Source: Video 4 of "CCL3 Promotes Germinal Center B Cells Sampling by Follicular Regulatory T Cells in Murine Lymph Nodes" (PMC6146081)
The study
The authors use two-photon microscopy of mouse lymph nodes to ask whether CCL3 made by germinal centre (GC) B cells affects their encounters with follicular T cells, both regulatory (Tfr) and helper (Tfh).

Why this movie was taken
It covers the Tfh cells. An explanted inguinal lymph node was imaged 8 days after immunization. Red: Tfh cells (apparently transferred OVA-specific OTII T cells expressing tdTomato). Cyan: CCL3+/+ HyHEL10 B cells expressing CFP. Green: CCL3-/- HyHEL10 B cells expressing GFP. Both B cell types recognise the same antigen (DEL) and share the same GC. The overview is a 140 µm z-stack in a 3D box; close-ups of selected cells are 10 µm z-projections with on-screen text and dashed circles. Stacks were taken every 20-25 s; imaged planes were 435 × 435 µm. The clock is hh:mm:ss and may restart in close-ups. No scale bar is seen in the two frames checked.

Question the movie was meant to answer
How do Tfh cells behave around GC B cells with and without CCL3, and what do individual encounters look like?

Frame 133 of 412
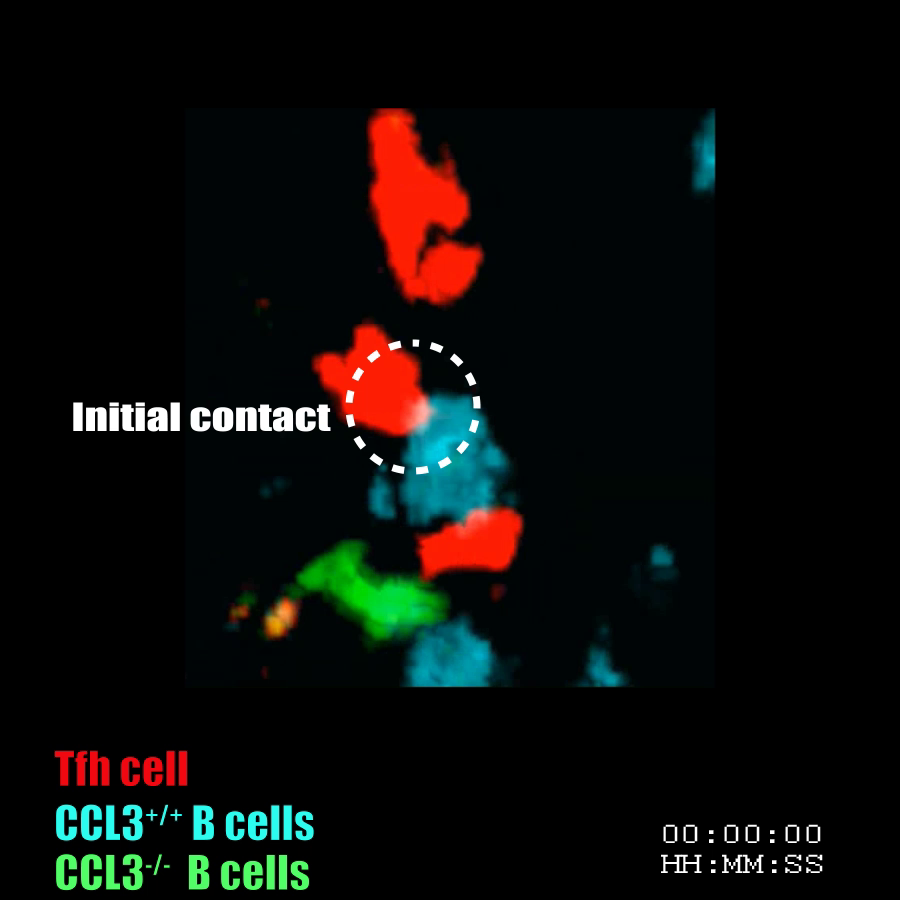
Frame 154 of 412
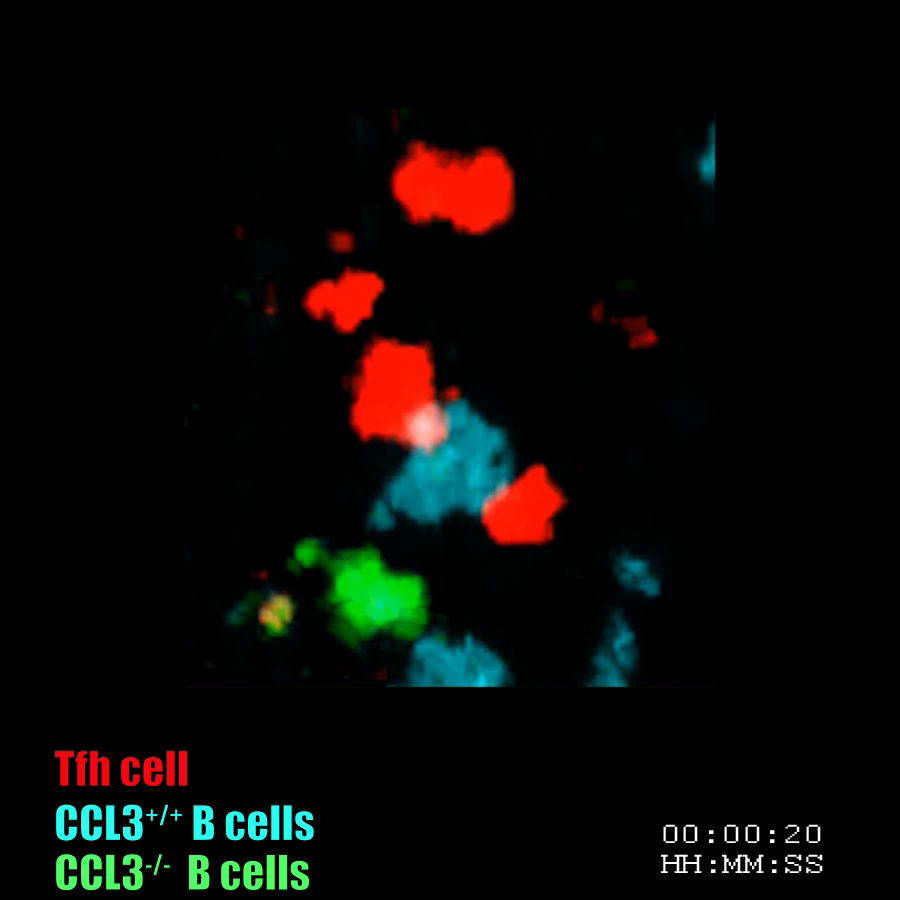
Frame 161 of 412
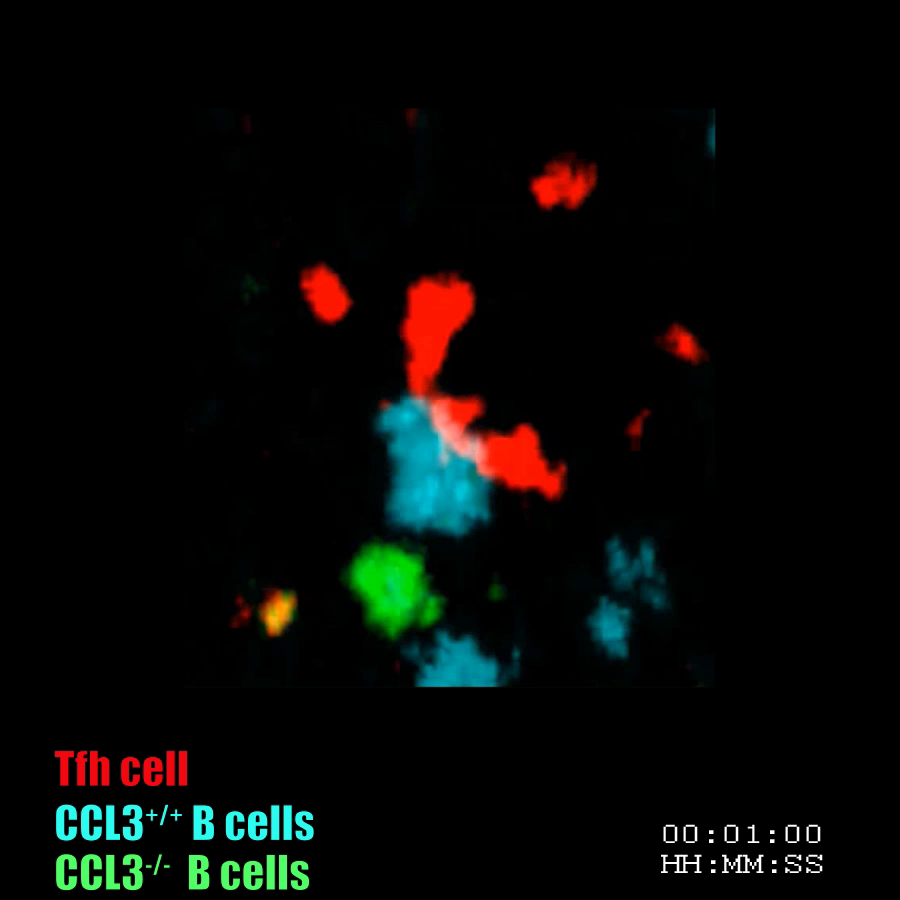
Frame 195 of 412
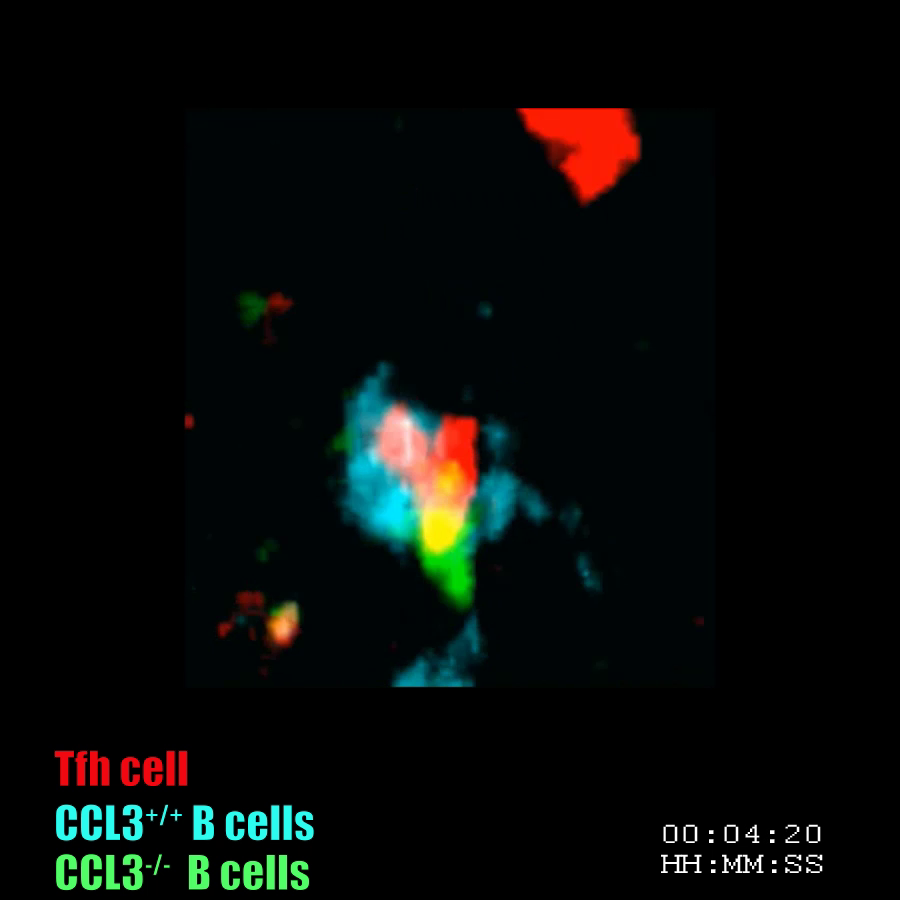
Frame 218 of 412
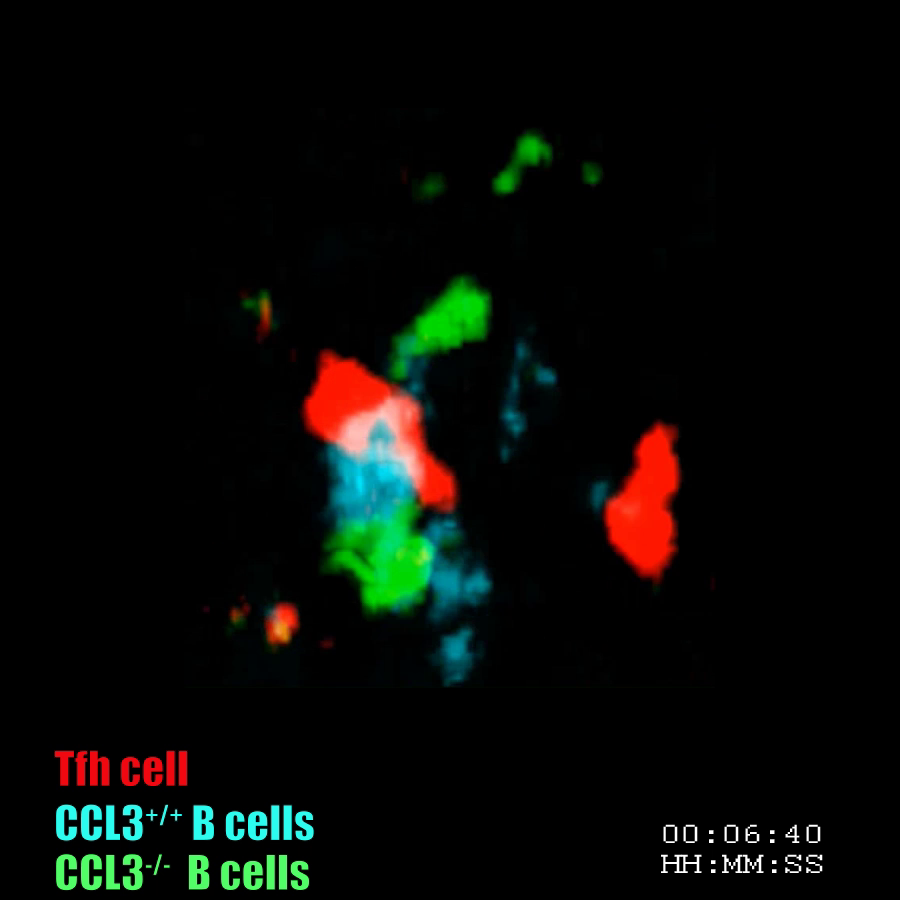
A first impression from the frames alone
The 'long contact' may be a relay between two Tfh cells. Seen: at 1:00 the featured Tfh cell has thinned to a neck on the B cell, while a second Tfh cell lies along the flank and a continuous strip of overlap joins the two. By 1:40 a dumb-bell-shaped Tfh profile lies on the flank, at the second cell's former site, and another elongated Tfh profile is moving away. Inference: either the featured cell poured onto the flank and the second left, or the second stayed and the first merged with it or left. An exchange would turn one contact of nearly eleven minutes into a brief contact plus a longer one, and would suggest that one B cell can receive help in relay. Shared reporter colour and stacks 20 s apart leave this open.

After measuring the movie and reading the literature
Apparent T-cell swap on one B cell unresolved
Two helper T cells touched one B cell and their images merged; the T cell seen moving off to the right is most likely a third cell, and which of the two stayed cannot be settled from this movie, although the authors' single long contact is somewhat more likely than a swap.

The test that would settle this, 3D tracking in raw stacks, cannot be run here, and the two substitutes do not settle it.

Germinal centre B cells need help from Tfh cells. The first reader suspected that this movie's example of a long contact is two Tfh cells taking turns. This is one event.

Two Tfh cells do touch the featured CCL3+/+ B cell in all three stacks from 0:00 to 0:40, and their profiles merge at 1:00. The 1:20 stack, which the reader lacked, shows a head and a flank foot joined only by a faint strand. At 1:40 and 2:00 a dumb-bell is seen; its head shrinks as its foot grows, and at 2:20 one compact cell remains.

The close-up is a 10 um slab. I found the same event in the full-depth overview. There the elongated profile moving off to the right links over eight of eight stacks to a third Tfh cell, already separate at 0:00. That cell is probably not a departing partner (about 90%). Another Tfh profile, invisible in the slab, leaves the B cell upward from 1:40 to 3:20. One Tfh cell therefore probably stayed and one left; the question is which.

For the featured cell staying: the head drains into the foot, the remaining cell is nearer its size, and the leaver is nearer the second cell's size. Against: the 1:20 link is weak; at 1:00 the flank piece is joined more strongly to the second cell than to the head (225 against 145); and at full depth at 1:20 head and foot are two objects about the size of the original cells. Size is a poor label: of 76 Tfh tracks, nine grew at least 1.5-fold and nine shrank to two thirds or less. A small red profile also joins the leaver, so its origin is uncertain. I put the featured cell staying with the second leaving at about 60%, exchange at 25%, and the rest on the leaver being another cell.

The paper gives the clip as a single contact over 5 minutes and plots durations per contact (Figure 6I-L, legend of Movie S4). It does not discuss other Tfh cells on this B cell. The nearest other paper opened, PMC8528402, describes entangled follicular T-B contacts but no exchange in the passages read. Other movies cannot test this.

Seen: brief co-contact by two Tfh cells, a third cell passing by, and one leaving out of the slab. Untested: who left, why, and whether the B cell received help from either. Partner changes after 3:20 were not examined.

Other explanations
1. True exchange: the foot is the second cell and the featured head leaves upward between 2:00 and 2:20. For: all the points against the preferred reading; the jump from about (310,180) to the tail at (220,214) is about 10 um in 20 s (about 30 um/min), within the third cell's 8-34 um/min. Against: the leaving lobe at (222,235) is present beside the head at 2:00; the remaining cell would have to grow about 1.6-fold and the leaver shrink to about half (5th percentile of late/early ratio is 0.60). About 25%.
2. Neither: the second stays hidden, and the upward leaver is another cell, e.g. the small left profile at (156,154)-(156,188), which joins the departing tail by 2:20. Featured contact continues. About 13%.
3. Second cell leaves as the right-hand profile: needs about 51 um/min from 1:00 to 1:20, against about 28 for the third cell (from a check centroids), and leaves the third cell missing. Against one point: third-cell area rises to 6,989-7,397 px at 1:40-2:00 before falling to 4,795, so a brief merger is not excluded. About 5-8%, overlapping the others.
4. Fusion or membrane transfer: not needed; same-colour saturated profiles merge in a 10 um projection. <2%.
5. Drift or splicing: the autofluorescent body stays within about 15 px; rejected.

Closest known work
PMC6146081 (source, opened): the same event, given as one long contact. Left over: it does not discuss the other Tfh cells on that B cell.
PMC8528402 (opened, passages; nearest other paper): OT-II T cells and MD4 B cells in follicles make contacts shortened in duration but extensive in area, 'entangled'. Same: a deformable T cell spread on a B cell. Differs: no T-cell exchange in the passages read.
PMC6104813, PMC5770159, PMC5165234 (opened, passages): T-B contact or GC imaging and modelling; no exchange in the passages read.
Okada 2005 is a lead from memory; two guessed ids were not in the open collection, so untested.
New beyond these: nothing established; one unresolved co-contact.

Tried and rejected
Connectivity as an identity test: failed its control, since profiles that were two distinct cells one stack earlier join at 145 at 1:00. Size as an identity test: weak (9 of 76 tracks grow >=1.5-fold, 9 of 76 shrink to <=0.67; automatic nearest-neighbour tracks, not hand checked). Size of the remaining cell after 3:40: not usable. Depth from parallax: too uncertain. Weak 1:20 out-of-slab piece: a rim of the foot. Residuals at x about 95-110 include the overview's ruler and were ignored. Positive control for the subtraction: it finds the third cell at 0:00 (6,071 px at (409,132)) before its dim entry into the slab at 0:20. Literature searches (titles and abstracts only) found no report of Tfh relay.

